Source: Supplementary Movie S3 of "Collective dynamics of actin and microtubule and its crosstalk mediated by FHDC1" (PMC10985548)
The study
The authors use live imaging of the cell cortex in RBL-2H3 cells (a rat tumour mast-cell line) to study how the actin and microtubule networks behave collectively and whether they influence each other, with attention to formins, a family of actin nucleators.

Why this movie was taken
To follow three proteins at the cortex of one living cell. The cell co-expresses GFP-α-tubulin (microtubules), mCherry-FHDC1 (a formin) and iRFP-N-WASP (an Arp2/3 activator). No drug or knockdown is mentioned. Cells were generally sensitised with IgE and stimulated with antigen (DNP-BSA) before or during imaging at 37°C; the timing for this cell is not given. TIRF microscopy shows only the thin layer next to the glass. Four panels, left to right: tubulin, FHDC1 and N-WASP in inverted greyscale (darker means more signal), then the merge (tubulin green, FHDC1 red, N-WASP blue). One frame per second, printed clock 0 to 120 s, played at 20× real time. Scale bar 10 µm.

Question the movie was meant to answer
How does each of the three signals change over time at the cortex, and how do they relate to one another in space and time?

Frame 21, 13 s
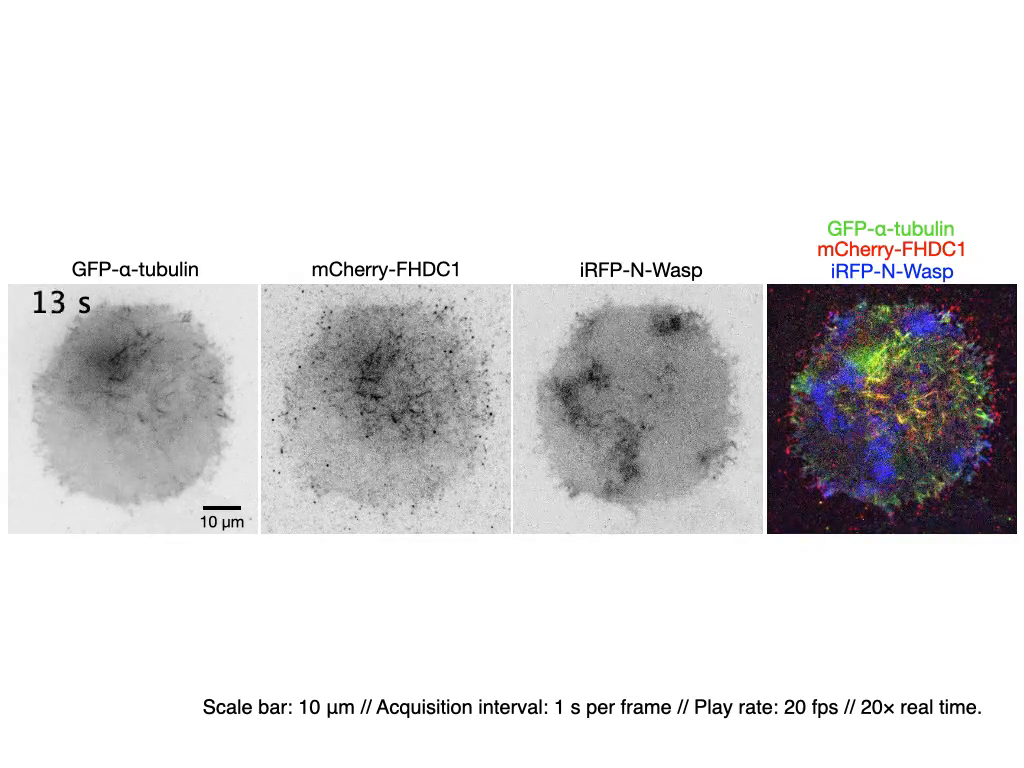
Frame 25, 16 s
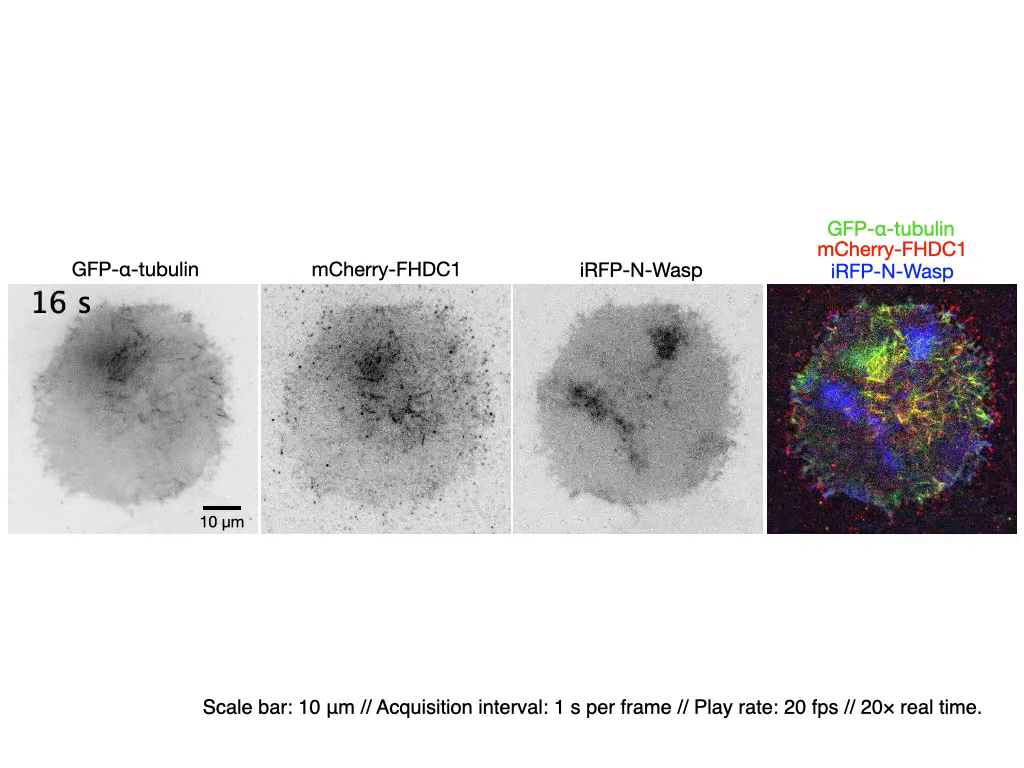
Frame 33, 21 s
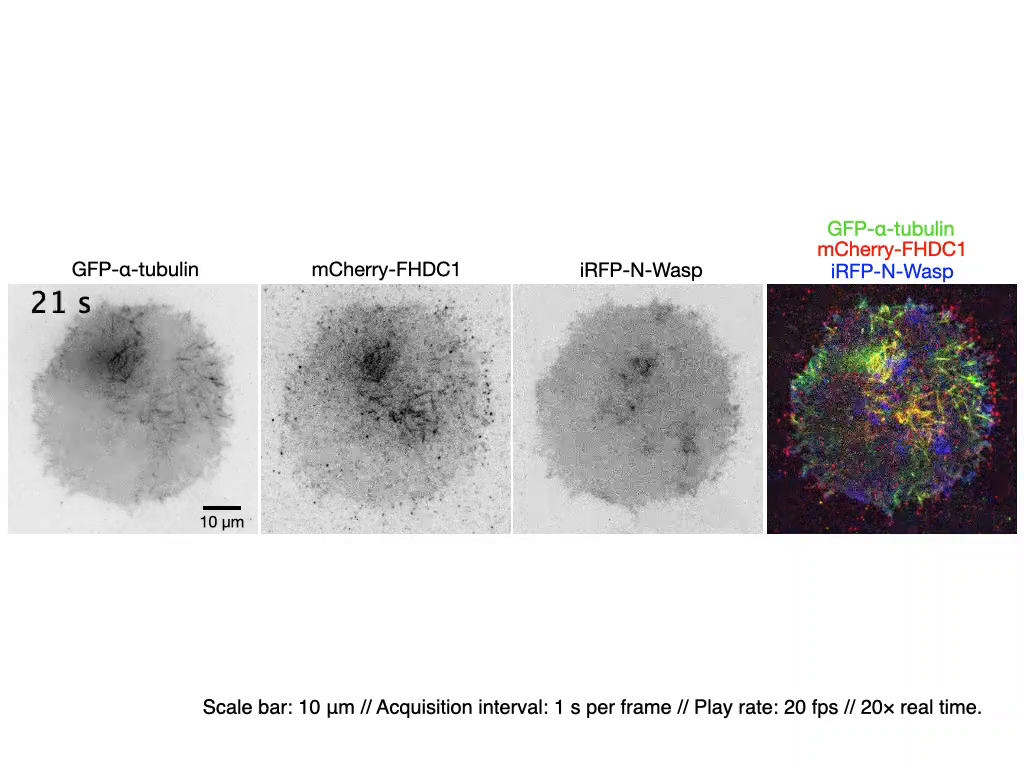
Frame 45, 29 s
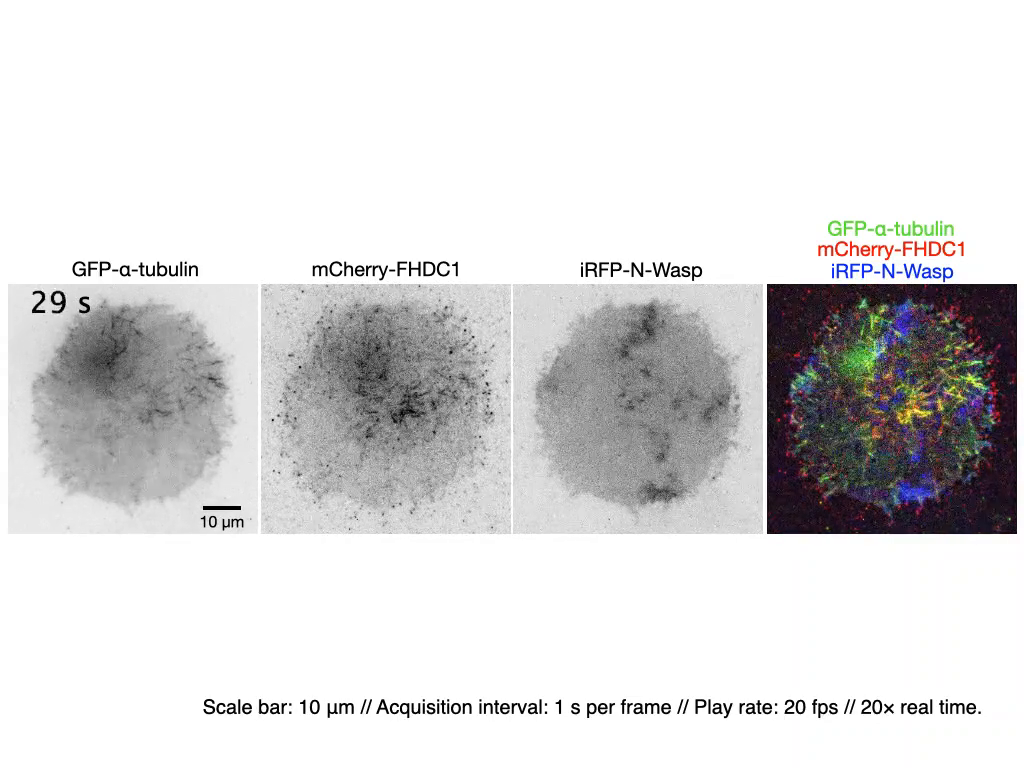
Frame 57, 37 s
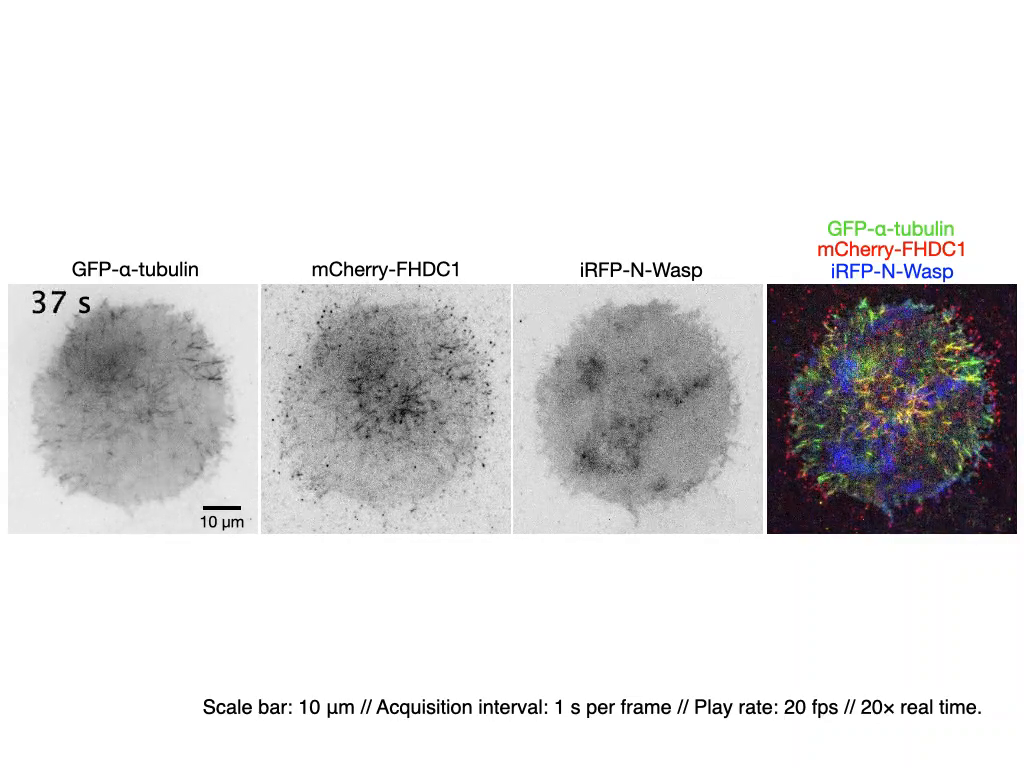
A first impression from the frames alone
Microtubules and FHDC1 cycle a quarter period ahead of N-WASP, and begin to leave before actin should peak. Seen: both signals rise in quiet cortex, overlap N-WASP as it arrives, fall fastest around its local peak and reach their low afterwards. This is neither in-phase nor strict antiphase. Known in these cells: N-WASP precedes Arp3, which precedes actin (source cited in the notes). Inference: much of the loss comes too early to be simple pushing by finished actin. Early microtubule catastrophe, membrane lifting or a shared upstream signal such as Cdc42 or lipid turnover deserve testing.

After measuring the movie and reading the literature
Microtubules fade as the N-WASP wave arrives
In two mast cells, microtubules build up at the cell base, start to fade about 3-4 seconds after N-WASP begins to arrive and reach their low 5-7 seconds after N-WASP peaks, a timing the source paper already plots.

Waves of N-WASP cross the base of this mast cell about every 29 s. I asked where in that cycle microtubules and the microtubule-binding formin FHDC1 come and go.

The observation holds. On average tubulin and FHDC1 rise through the quiet phase, peak 4-5 s before the local N-WASP peak, fall fastest at it and bottom 5-6 s after. Tubulin peaks before N-WASP in 96% of 943 events in this cell and 91% of 1339 in a second, against about 45% by chance. Cross-correlation gives 6 s and 5 s leads with almost no zero-lag correlation, unchanged when the cell mean is removed. Three limits: the moment of steepest fall is scarcely better than chance for single events; the second cell's cross-correlation maximum is weaker and later, 9.3 s; and the FHDC1/N-WASP lead could be tested in one cell only.

The interpretation is partly supported. Cause is untested: actin is not imaged and nothing is perturbed. Loss does begin before actin should peak, but not before the wave: it starts 3.9 s after N-WASP onset here and 3.4 s in the second cell. Published delays put the actin peak near +5 s, at the tubulin minimum, and the paper's actin and tubulin traces are antiphase. Antiphase requires tubulin to fall while actin rises. Finished actin is therefore an unlikely cause, but growing actin is not excluded.

The source paper already contains the finding. It plots tubulin against N-WASP for what appears to be this cell, notes the overlap, reports FHDC1 leading FBP17 by 3.9 s, and calls Movie S3 phase-shifted. It also discusses shared GTPase and lipid signals.

One caveat remains. The paper uses EB1 to exclude microtubules leaving the TIRF layer. Membrane height in this cell system rises fastest with FBP17, the phase of tubulin loss here, and diffuse-like tubulin dips 16% in both cells. But filament contrast drops 35-38%, diffuse EB1 only 6%, and N-WASP never dips below its quiet level. A uniform lift therefore fails as the whole cause. In this movie filaments stayed low while the diffuse signal began recovering; in the second cell they recovered together, so I do not rely on it. Mostly genuine shrinkage is the best inference, on compressed video.

Taxol stops the waves and nocodazole does not, which leaves cause and consequence open. This is a robust, published phase relation.

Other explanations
1. Membrane lifting. For: in this cell system membrane height rose fastest with FBP17 and peaked seconds later, roughly 140 nm (PMC5762918), the phase of tubulin loss here; diffuse-like tubulin (2 of 2 cells) and EB1 (1 of 1) dip with the filaments. Against: diffuse N-WASP never falls below its quiet level, lowest 0.997 and 0.994 in the two cells, though residual bound N-WASP could mask a dip; diffuse EB1 falls only 6% where diffuse tubulin falls 16%, which a uniform lift would not give. Sole cause 7%; contributor 40%.
2. Pushing or steric exclusion by assembling actin. Not excluded: loss overlaps the predicted actin rise. Actin not imaged. Contributor 35%.
3. Shared upstream signal (Cdc42, phosphoinositides). N-WASP onset precedes loss by 3-4 s, which permits it; Cdc42 waves can persist without actin waves (PMC11378572). Microtubule response untested. Contributor 35%.
4. Microtubule shrinkage driving actin through FHDC1 release (paper's model). Taxol stops waves (5 cells); nocodazole does not (13 cells). Undecided here.
5. Artefact (drift, focus, bleaching, bleed-through, duplicated frames). Under 2%: nulls, cell-mean removal, the lag itself, and a second cell with tubulin on mCherry instead of GFP.

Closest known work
Nearest: PMC10985548 (source, opened). Same cell, same phase relation, plus actin, EB1 and drugs. Left as new: only the onset delay (3-4 s after N-WASP, 2 cells) and the filament/diffuse comparison.
PMC5762918 (opened, passages): same cell system; dh/dt in phase with FBP17, height lags; no microtubules in the passages read.
PMC11378572 (opened, passages): same laboratory and cells; N-WASP 2.8 s before Arp3, Arp3 2.3 s before LifeAct; no microtubule imaging in the passages read.
PMC13538037 (opened, passages): neuronal oscillator involving branched actin; different system, no matching phase test found.

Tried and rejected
Global focus or bleaching; duplicated frames (removed); chance alignment (nulls); regional or early/late dependence of the onset delay (little); tubulin loss preceding N-WASP arrival (rejected in both cells); pure membrane lift. Did not hold up: filament loss outlasting the diffuse dip (S3 only, not Video4); a per-event rule that the steepest fall is at the N-WASP peak (59-67% of events, null max 57-59%); an exact quarter-period lag in Video4. My earlier per-event figure of 98% used a lopsided window and is replaced by 96%. Literature searches outside the source gave no closer hit.

